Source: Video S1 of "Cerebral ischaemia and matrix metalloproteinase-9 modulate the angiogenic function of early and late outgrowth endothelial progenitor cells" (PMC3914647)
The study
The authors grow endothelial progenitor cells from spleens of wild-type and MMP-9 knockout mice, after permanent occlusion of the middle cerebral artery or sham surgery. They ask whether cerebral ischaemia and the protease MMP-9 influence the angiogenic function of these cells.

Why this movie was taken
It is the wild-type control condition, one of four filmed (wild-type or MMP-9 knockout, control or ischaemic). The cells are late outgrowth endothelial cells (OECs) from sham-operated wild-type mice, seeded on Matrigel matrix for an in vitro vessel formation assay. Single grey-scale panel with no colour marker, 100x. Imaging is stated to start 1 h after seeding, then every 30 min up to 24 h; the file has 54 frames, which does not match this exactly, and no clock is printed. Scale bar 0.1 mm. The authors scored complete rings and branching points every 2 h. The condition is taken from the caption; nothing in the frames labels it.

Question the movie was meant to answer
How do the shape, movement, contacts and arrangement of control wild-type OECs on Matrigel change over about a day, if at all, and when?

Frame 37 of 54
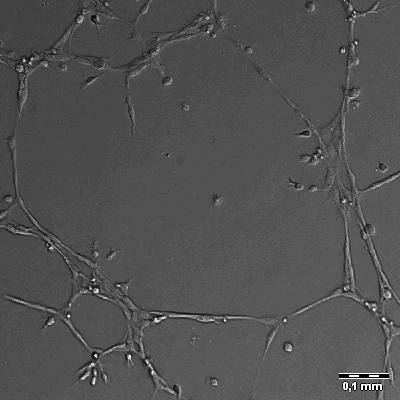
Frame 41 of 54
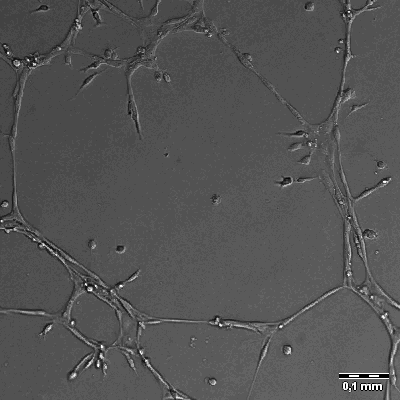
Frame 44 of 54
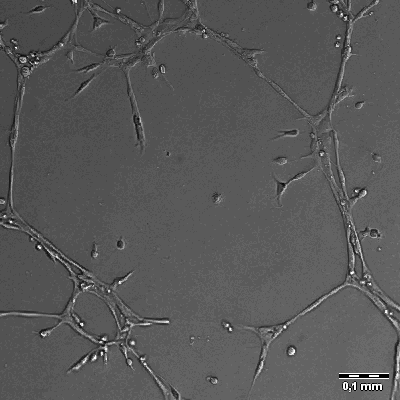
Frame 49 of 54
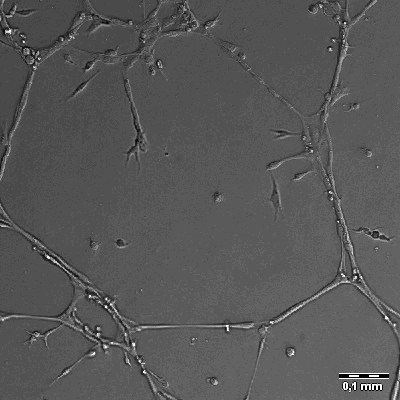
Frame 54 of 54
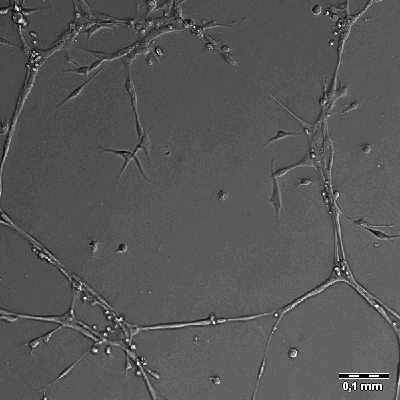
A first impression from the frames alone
A broken cord is rebuilt along a hair-thin surviving thread, mainly from one side. Seen: the cord parts by frame 43 and the gap passes 100 µm by frame 44, with a barely visible straight thread across it. Thickening then advances mostly from the right-hand end, while the left stump first shortens, and a straight cord is back by frames 47 to 49. Inference: a residual tether (membrane nanotube, retraction fibre or strained matrix strand) keeps the route and may guide or carry cell material back. If so, cord breakage on Matrigel is not always final, and a ring can look lost while a mechanical or signalling link remains. Chance re-extension along the shortest line is the alternative.

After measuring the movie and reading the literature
A broken cell cord rejoins; thread barely detectable
In a dish of vessel-forming cells, one cellular cord parts by more than a tenth of a millimetre and is straight and continuous again a few frames later, with a barely detectable line across the gap meanwhile; both ends contribute to the repair, and nothing shows that the line guides it.

What cannot be settled comes first: without a membrane or matrix marker, thread cutting or faster filming, this movie cannot say what the thread is or whether it guides repair.

Endothelial progenitor cells on Matrigel gather into cords, which keep changing after the network has formed. The first reader picked out one late event: the lower main cord parts, then is rebuilt along a surviving thread, mainly from one side.

The break and repair are real, as one event. The cord is whole in frame 42, shows a 60 µm gap in frame 43, 106 µm in frame 44 and 124 µm in frame 46, and is continuous by frame 49.

The thread is probable. The file stores only 32 grey levels in small blocks, and the line averages less than one step. In 4 of 4 gap frames it scores above about 99% of random blank lines, while a line 9 px away does not. Against it, an earlier test was equivocal, and mid-gap alone is weaker, failing in frame 46 (p=0.072). A compression ghost is unlikely: the line shifts about 6 µm with its anchors and gap blocks are refreshed. Nearby debris stays within a pixel, which disfavours a groove fixed in the gel.

The one-sided claim fails. The right arm leads while the left stump retreats, but between frames 46 and 47 the left edge jumps 62 µm and the right 22 µm.

Of four long breaks found by eye, three rejoined and two had a secure line. S2 repeats the sequence, though onto a changed node. The main movie's upper-right cord rejoined with no detectable line, at lower contrast. In S3 two aligned stumps with an insecure line stayed apart. S4 was not testable.

The best explanation is ordinary remodelling: thin cells slide apart, leave a drawn-out process, and spread back. A matrix strand remains possible, since cells permanently compact Matrigel beneath networks.

The paper mentions dynamic remodelling visible only in its videos and plots mean counts. The supplement text adds nothing on this event; Figure S4's legend was read but its image could not be seen. Regrowth along residual tracks is known in vivo, and tube retraction on Matrigel is known. What remains is a modest new case and a caution: a ring lost at one time point may return.

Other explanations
1. Strained or compacted matrix strand under the old cord (about 20%). For: cells on Matrigel permanently compact the matrix beneath networks (PMC6327038). Against: the line moves about 3 px relative to debris, though a strand could be pulled with its anchors and the debris match is weak.
2. Independent re-extension along the shortest path, the line being only thin new protrusions (about 15%). For: evidence is weakest at mid-gap; the upper-right cord rejoined without a detectable line; the final straight course is expected under either account. Against: a line is already detected in frames 43-44, while the left stump is still retreating.
3. Compression or display artefact (about 5%). For: 32 grey levels and block coding. Against: above the null in four consecutive frames, absent 9 px away, changes position, blocks refreshed.
4. An open-ended nanotube carrying signals or material: a special case of the best explanation, with no specific evidence here.

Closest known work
Nearest in assay: PMC6327038 (opened in part): endothelial cells on Matrigel permanently compact matrix beneath the network, and aligned fibres may guide extension between cells. Same: assay and idea of a retained track. Differs: passages read describe no break followed by repair along a thread.
Nearest in idea: PMC3655287 (opened in part): disconnected vessel segments in rat mesentery bridged by collagen IV tracks, citing tumour vessels that regrow along empty basement membrane sleeves. Differs: in vivo, days, fixed tissue, pericytes, not followed over time.
PMC6468051 (opened in part): time-lapse on Matrigel; tubes retract from each other, noted after about 7 h. No reconnection in the passages read.
PMC3164368 (opened in part): nanotubes between endothelial progenitors and stressed endothelial cells; organelle transfer, not cord repair.
PMC6173884 (not opened): abstract reports nanotube-like processes between facing brain microvessels.
Left as new: one filmed break-and-repair of a progenitor-cell cord with a probable line across the gap, plus one similar case in S2. Only openly licensed papers were searched, so absence is not proof.

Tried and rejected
First thread test with a small local background: z only 2.5-3.3 in frames 44-46, with debris about 12 px below the line inside the background; replaced by random blank lines, where mid-gap stayed weaker (frame 46 p=0.072). Stale-block ghosting tested and unlikely. 'Mainly from one side' rejected by gap edges. Fixed gel groove disfavoured, not excluded. 'A thread in every break' not supported: upper-right frames 26-28 p=0.24-0.79; S3 p=0.045-0.25. 'Aligned stumps always rejoin' rejected: S3 frames 36-54. No rates per hour given, because the frame interval is uncertain.

